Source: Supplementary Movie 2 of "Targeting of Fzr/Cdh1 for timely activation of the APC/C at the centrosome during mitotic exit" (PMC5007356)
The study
The APC/C is a ubiquitin ligase that marks cell cycle proteins for destruction, and it needs an activator, either Fzy (Cdc20) or Fzr (Cdh1). The authors study where these activators sit in Drosophila cells during the cell cycle and what their location does.

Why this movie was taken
It follows Fzy, for comparison with a similar movie of Fzr. It shows live neuroblasts (neural stem cells) from third-instar larval brains, dissected in PBS and slightly squashed. No mutation or drug treatment is stated. GFP-Fzy (green; the stock listed uses a polyubiquitin promoter) shows where Fzy is. mCherry-Tubulin (red) shows microtubules and is used to judge mitotic stage. Left panel: merge; right panel: GFP-Fzy alone. Spinning disk confocal, 100x lens, single optical sections; the methods give 30 s intervals unless otherwise stated, but no interval is given for this movie. 84 frames, no printed clock. Scale bar present, length not stated for the movie.

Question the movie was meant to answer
Where in the neuroblast is GFP-Fzy, including at the centrosomes, and does its distribution change as the cell goes through division?

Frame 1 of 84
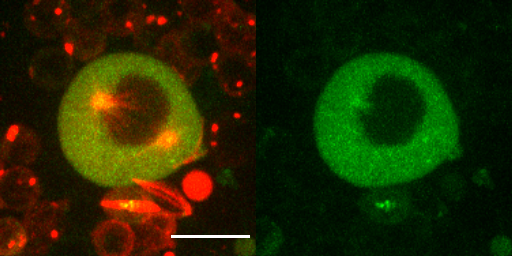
The large cell is a neuroblast, a stem cell that divides asymmetrically to renew itself and produce a smaller ganglion mother cell. Its two centrosomes nucleate the microtubules that will build the spindle. From other work, Fzy activates the APC/C in mitosis, but the spindle checkpoint restrains it at unattached kinetochores until chromosomes attach; APC/C-Fzy then triggers destruction of securin and cyclin B. The movie asks where Fzy sits as this cell passes through these steps, and whether centrosomes concentrate it.

The neuroblast is now in late prophase, probably close to nuclear envelope breakdown: mCherry-Tubulin marks two strong asters on nearly opposite sides of the nucleus, with no spindle yet. GFP-Fzy fills the cytoplasm and is largely kept out of the nucleus, so the envelope still acts as a barrier. Microtubules from one aster reach across the nuclear area, and Fzy slightly indents the nuclear edge there; the envelope may be deformed or starting to open. Both asters already hold a modest Fzy excess, about 1.4-1.5 times the cytoplasm, so the centrosome regions do collect Fzy, though less steeply than tubulin.

Below it, a smaller cell, probably a ganglion mother cell, has what looks like a compact bipolar spindle with bright Fzy spots mid-spindle, where kinetochores would lie, which suggests that Fzy relocates there once the envelope opens.

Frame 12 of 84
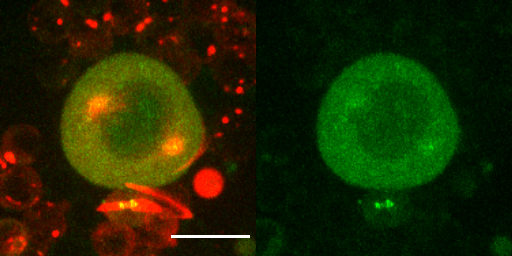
The neuroblast's nuclear barrier is now failing for Fzy, placing the cell at the end of prophase. Fzy stays out of the nucleus through about frame 5, enters weakly over the next few frames with a few faint puncta inside by frame 10, then rises to more than half the cytoplasmic level by frame 12. Tubulin in the same region has hardly risen. Nuclear pores probably disassemble first, making the envelope leaky before it opens fully; regulated Fzy import is another possibility. The puncta may be early kinetochore binding, but they are too faint to tell.

The early dent in the nucleus was therefore probably deformation by aster microtubules, not rupture. The asters stay apart with no spindle between them, and both keep concentrating Fzy throughout this interval: roughly 1.5-2 times the cytoplasm at the one by the dent, strongest around frame 10, and 1.2-1.8 times at the other. The level fluctuates but persists, so Fzy binds the centrosomes, or the material around them, before the nucleus opens.

The smaller cell keeps its spindle and mid-spindle Fzy spots, so it has not entered anaphase, perhaps because its checkpoint is still active.

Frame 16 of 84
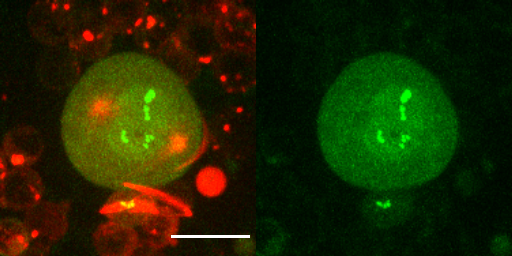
The neuroblast has entered prometaphase, and Fzy is loading rapidly onto what are almost certainly kinetochores. Nuclear Fzy draws level with the cytoplasm by frame 14 and slightly exceeds it by frame 15, while tubulin fills the same region more slowly. Small Fzy foci appear in frame 15 and become much brighter and larger by frame 16, so strong binding follows the loss of the nuclear barrier; the faint earlier puncta were at most its beginning.

In other work, unattached kinetochores recruit Fzy with BubR1 and other checkpoint proteins, producing the inhibitor that holds back the APC/C. In other larval neuroblasts too, GFP-Fzy appears on kinetochores right after envelope breakdown (PMC5155540). The foci are scattered through the former nucleus and no spindle joins the two asters, so most chromosomes are probably unattached. The slight excess of Fzy around them suggests local retention, perhaps by remaining envelope membranes.

The centrosomes lose their Fzy over the same two frames: it is still about 1.4-1.6 times the cytoplasm at frame 14 and close to the surroundings by frame 16, although both asters keep their tubulin. Kinetochores may outcompete them for Fzy, or mitotic entry may weaken centrosome binding. The smaller cell remains before anaphase.

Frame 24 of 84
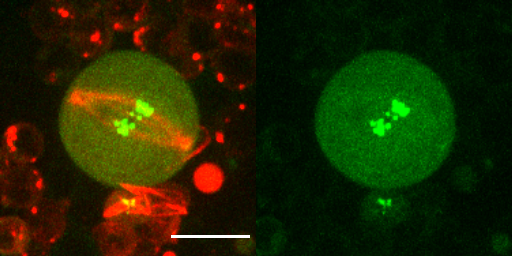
The neuroblast has built a bipolar spindle and is gathering its chromosomes toward the equator, so it is now in late prometaphase. Tubulin first spreads between the asters around frames 19-20, then resolves into bundles by frames 21-24, as the poles move apart toward the cortex. Some bundles end near the Fzy foci and are probably kinetochore fibres.

The foci enlarge early, then draw together from a scattered arc into two large clusters at mid-spindle, with smaller spots between them. One small pair lies roughly along the spindle axis, as expected for sister kinetochores pulled toward opposite poles, although neighbouring small chromosomes could look similar. Fzy stays bright despite apparent microtubule contact, so its presence here does not by itself mean unattached.

Fzy's excess in the former nuclear region fades by about frame 20, consistent with remaining membranes dispersing. Neither spindle pole concentrates Fzy distinctly. The smaller cell still keeps its mid-spindle Fzy spots and shows no anaphase.

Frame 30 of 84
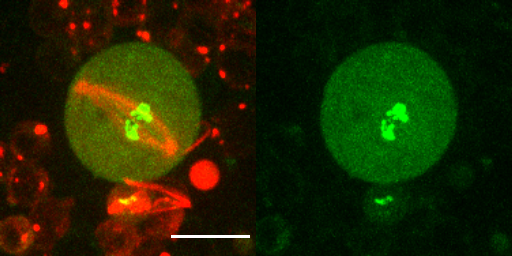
The neuroblast is completing chromosome alignment and is now close to metaphase. The two Fzy clusters draw steadily closer, and the line joining them, oblique at frame 24, turns nearly perpendicular to the spindle axis by frame 30. Opposing pulls on kinetochores, with pushing forces on chromosome arms, probably bring the chromosomes to this plate; this movie cannot separate those forces.

The spindle also narrows at its waist and tilts by roughly 10-15 degrees, while one pole sits a little farther from the cortex. In other neuroblasts, cortical dynein pulling on astral microtubules orients the spindle along the polarity axis; without a polarity marker, tilt out of the optical section or rolling of the whole cell could contribute.

Fzy remains strong at the clusters, consistent with continued exchange there and perhaps a checkpoint not yet satisfied, and neither pole concentrates it. No sister sets separate. The smaller cell's spots gather into a short band by frame 30, still without anaphase.

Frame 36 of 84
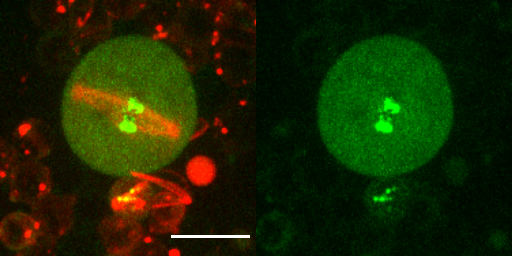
The neuroblast is holding a metaphase-like state rather than entering anaphase. Its spindle swings back by 10-15 degrees, mostly around frames 32-34, undoing the tilt it had gained by frame 30, then settles at nearly constant length. The two Fzy clusters turn with it and stay roughly perpendicular to its axis, so chromosomes and spindle rock as one unit, as expected if microtubules hold the kinetochores firmly. Unequal cortical pulling on astral microtubules could drive this rocking, but rolling of the whole cell would look the same.

The clusters change shape slightly and sharpen, with a few small spots remaining between them, but no sister sets part. Fzy stays well above the cytoplasm there, although its summed excess falls by about a fifth from frame 30 while the cytoplasmic level holds. Attachments may be shedding some checkpoint protein, with focus as another possible cause. Neither pole shows a distinct Fzy focus. The remaining Fzy fits a checkpoint still restraining the APC/C, though Fzy location alone does not report its activity.

In the smaller cell, the Fzy band spreads into an oblique row of spots alongside a microtubule bundle. Spindle reorientation or kinetochore rearrangement could explain this; two separating groups are not evident, so anaphase is not established.

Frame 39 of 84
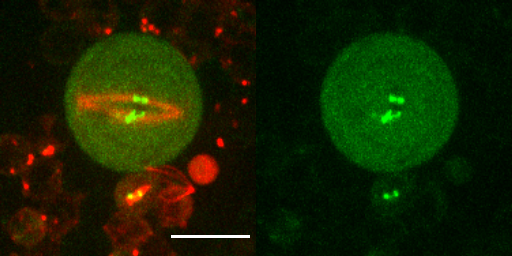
The neuroblast remains in a metaphase-like state, and its Fzy clusters now show a finer organisation that fits bi-oriented chromosomes. Through frames 37-38 each cluster becomes more lobed, and by frame 39 the upper one is a pair of spots lying along the spindle axis beside a microtubule bundle. These are probably sister kinetochores, or small groups of them, pulled toward opposite poles. Their gap stays short and no sets travel poleward, so this looks like tension across still-joined sisters rather than anaphase.

The abrupt change at frame 39 needs caution: surrounding cells change too, so the optical section has probably shifted. The smaller Fzy clusters, the missing spots between them, the spindle's flatter tilt and its open centre therefore need not mean Fzy loss or real remodelling. Cytoplasmic Fzy is still even, with no distinct focus at either pole.

The smaller cell's row of Fzy spots becomes two along a microtubule bundle, but the same shift prevents calling this sister separation.

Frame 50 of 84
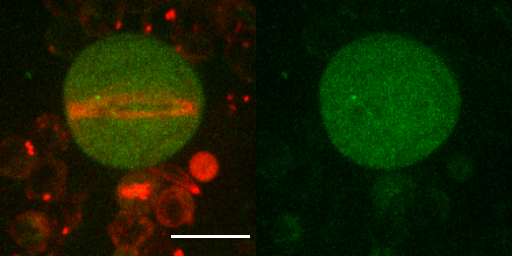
The neuroblast has left metaphase and entered anaphase at about frames 47-48, losing Fzy from its kinetochores as it goes. Paired foci along the spindle axis become clearer through frame 45, supporting the earlier reading of bi-oriented sisters. One cluster is already dimmer by frames 45-46. The summed kinetochore Fzy halves between frames 44 and 47 and is about a tenth by frame 48, while the gaps within pairs widen by roughly half, so Fzy loss begins before obvious separation. The foci still visible then move poleward: by frame 49 one lies nearer a pole, and by frame 50 the equator is clear and one spot has covered more than half the way from the equator. The spindle is about 15% longer than in metaphase, with poles close to the cortex.

Cytoplasmic Fzy barely changes meanwhile, so this looks like release from kinetochores rather than bulk destruction or bleaching, as expected when checkpoint signalling ends and APC/C-Fzy is freed. In other neuroblasts, GFP-Fzy likewise stays on kinetochores until anaphase onset (PMC5155540). Kinetochores leaving the optical section may add to the loss. Neither pole gains a distinct Fzy focus.

The smaller cell's Fzy spots fade by frames 43-45 while its spindle thickens, from mitotic exit or a focus change; no sister separation is visible.

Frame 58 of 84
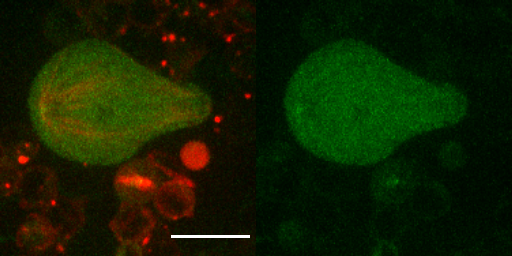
The neuroblast is now in late anaphase, reshaping itself for an unequal division. From about frame 53 one end tapers, and by frames 57-58 the flanks draw inward next to it. The furrow is starting off-centre, and the narrow end is probably the future ganglion mother cell. The cell and spindle lengthen by roughly 30%, supporting anaphase at frame 50. The microtubules splay into wide, fainter bundles, densest at the broad pole. In other neuroblasts, polarity cues and the spindle bias cortical myosin toward the basal side, so the apical cortex expands while the basal side constricts (PMC5680339); neither is labelled here.

A faint arc of Fzy specks closes on the broad pole in frames 51-54, continuing the path of the last moving foci. It is probably a trace of Fzy on one set of sister kinetochores arriving there; the opposite set is not seen. Around frames 56-58 a weak, flickering Fzy excess sits on the tubulin-dense broad pole itself, so some Fzy may be returning to that centrosome. Elsewhere Fzy stays bright and even through both ends, so it is not destroyed wholesale at anaphase.

The smaller cell keeps its compact spindle, and Fzy spots reappear there, so their earlier fading was probably focus drift, not mitotic exit.

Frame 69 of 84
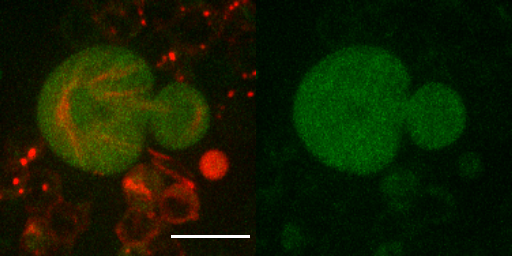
The neuroblast is now dividing its cytoplasm, pinching off the small daughter in late telophase. The narrow end first lengthens into a blunt column (frames 60-63). Its base then constricts quickly by frame 65, and the daughter rounds up to about half the neuroblast's diameter, supporting the earlier call that it is the future ganglion mother cell. An actomyosin ring probably closes the neck, as in other animal cells, while cortical tension rounds the bud. Midzone microtubules are gathered into the narrow neck and still span it, so abscission is not shown.

By frames 67-69, polar microtubules in both daughters curve around tubulin-poor regions, probably reforming nuclei. Fzy is neither clearly excluded from these regions nor enriched in them, so its nuclear exclusion has not returned. Both daughters inherit Fzy at similar brightness. The neuroblast's pole carries a small Fzy excess where tubulin is densest, clearest in frames 61-64 at up to about 1.4 times the cytoplasm and gone by frame 69. This is probably weak, brief rebinding at the centrosome; the small daughter shows no equivalent.

The smaller cell's Fzy spots fade from about frame 62 and its spindle becomes irregular; mitotic exit or focus drift could explain this.

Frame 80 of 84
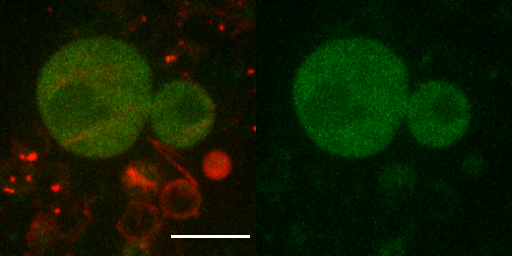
Both daughters are now rebuilding nuclei that keep Fzy out, restoring the cytoplasmic pattern of prophase. Fzy dims faintly over the nuclear regions around frame 75, and by frames 78-80 each daughter has a clear Fzy-poor nucleus, the neuroblast's lying off-centre, away from its daughter. Tubulin had already avoided these regions at frame 69, so Fzy exclusion comes later. A resealed envelope probably lets the nuclei expand by importing other proteins while Fzy stays behind; active export is also possible.

The strong polar microtubule arrays thin to a few bundles skirting the nuclei, which fits disassembly of the mitotic array. Much of this happens between frames 72 and 74; the whole tubulin image brightens at frame 73 alone, which exaggerates the drop. Midzone microtubules shrink to a faint trace at the narrowed junction, so abscission remains unproven. Cytoplasmic Fzy stays high, showing no wholesale destruction yet, and forms no distinct centrosomal focus.

The smaller cell keeps a thick microtubule bundle without distinct Fzy spots, so its stage is unresolved.

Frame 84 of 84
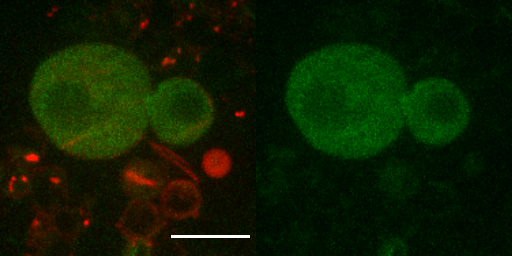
Both daughters are holding their interphase-like pattern, with Fzy in the cytoplasm and out of the nucleus. The Fzy-poor nuclei persist through every frame. By frame 84 the neuroblast's nucleus looks rounder and the daughter's sits inside a more even cytoplasmic rim, which fits continued nuclear rebuilding, though a small focus change could sharpen these outlines too. One microtubule bundle still runs beside the neuroblast nucleus while others fade, so the mitotic array is probably still being taken down.

The neuroblast broadens slightly from nearly round, perhaps as cortical tension relaxes or neighbours press on it. The daughters stay in contact, and the midzone trace is hardly visible by frame 84, but abscission is still not shown.

Fzy has thus cycled from cytoplasm and centrosomes to kinetochores and back to cytoplasm, remaining abundant after exit. Its centrosomal enrichment was modest but persistent in prophase, lost as the nucleus opened, and only weakly and briefly regained at the neuroblast pole in late division. A small or fast-exchanging centrosomal pool at other times is not excluded. The smaller cell keeps only a compact microtubule bar and diffuse Fzy, its stage unresolved.

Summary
Fzy activates the APC/C, but in other systems the spindle checkpoint recruits it to kinetochores and restrains it until chromosomes attach. The neuroblast starts in late prophase with two asters, Fzy kept out of its nucleus and modestly concentrated at both centrosomes. Fzy leaks in at frames 6-14, then leaves the centrosomes and loads brightly onto presumed kinetochores by frames 15-16. A bipolar spindle forms by frame 24, and the Fzy clusters align by frame 30, later resolving into pairs along the spindle axis. Kinetochore Fzy declines slowly in metaphase, then collapses over frames 44-49 as sisters part at about frames 47-48. The cell tapers at one end by frame 58 and pinches off a smaller daughter, probably a ganglion mother cell, by frames 65-69. Fzy-poor nuclei return in both daughters by frames 78-80 and persist to the end.

The frame interval is uncertain. At 30 s, nuclear opening to anaphase would take about 16 min, against about 9 min in other larval neuroblasts (PMC5155540), and clear furrowing would begin 4-5 min after anaphase onset, against about 2 min (PMC4544045). Either this cell is slow or the interval is nearer 15-20 s; the companion Fzr movie's clock steps by 20 s.

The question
Fzy's distribution clearly changes through division. In prophase (frames 1-14) it is cytoplasmic, outside the nucleus, and about 1.4-2 times enriched at one centrosome and 1.2-1.8 times at the other. It is then concentrated at kinetochores from prometaphase through metaphase (frames 15-47), with no distinct focus at the formed spindle's poles. It is nearly even in late anaphase (frame 58), apart from a weak, brief excess at the neuroblast pole in frames 56-64, and cytoplasmic again in both daughters (frame 84). In the companion movie GFP-Fzr forms much sharper centrosomal foci, which also weaken during mitosis and return at the neuroblast pole. The movie therefore answers the cell-cycle question clearly and shows a modest, mainly prophase centrosomal pool. Single sections, no kinetochore or centrosome marker, and high cytoplasmic Fzy could hide a small or fast-exchanging pool at other times.

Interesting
Centrosomes lose Fzy in the same two frames that kinetochores gain it (frames 14-16), while their tubulin stays. Kinetochores may compete for Fzy, or mitotic phosphorylation may weaken centrosome binding. The timing is clear in this one cell; the cause is a guess. Blocking kinetochore recruitment through BubR1 and watching the centrosomes would test it.

Fzy enters the opening nucleus faster than tubulin and is excluded later than tubulin afterwards (frames 12-15, 69-80). The nuclear barrier may open and close in stages, or Fzy may be actively transported. The entry order is firm, but on exit packed chromosomes could exclude microtubules before any envelope forms. Inert fluorescent proteins of several sizes, a nucleoporin marker and export inhibition would test this.

Most surrounding cells show very little GFP-Fzy although a polyubiquitin promoter drives it, while the new small daughter stays bright. Resting cells may destroy Fzy, perhaps through APC/C-Fzr, as in other cells. The difference is clear; this cause is a guess, since promoter activity or depth could contribute. Comparing degradation-resistant Fzy and Fzr depletion with a reporter from the same promoter would test it.

The smaller cell keeps a compact spindle and Fzy spots through most of frames 1-61 without visible anaphase, outlasting the neuroblast's mitosis. Its checkpoint may be prolonged by low Fzy or squash damage. Confidence is low because focus drifts. Z-stacks with chromosome and cyclin B markers, and Mad2 loss, would test it.

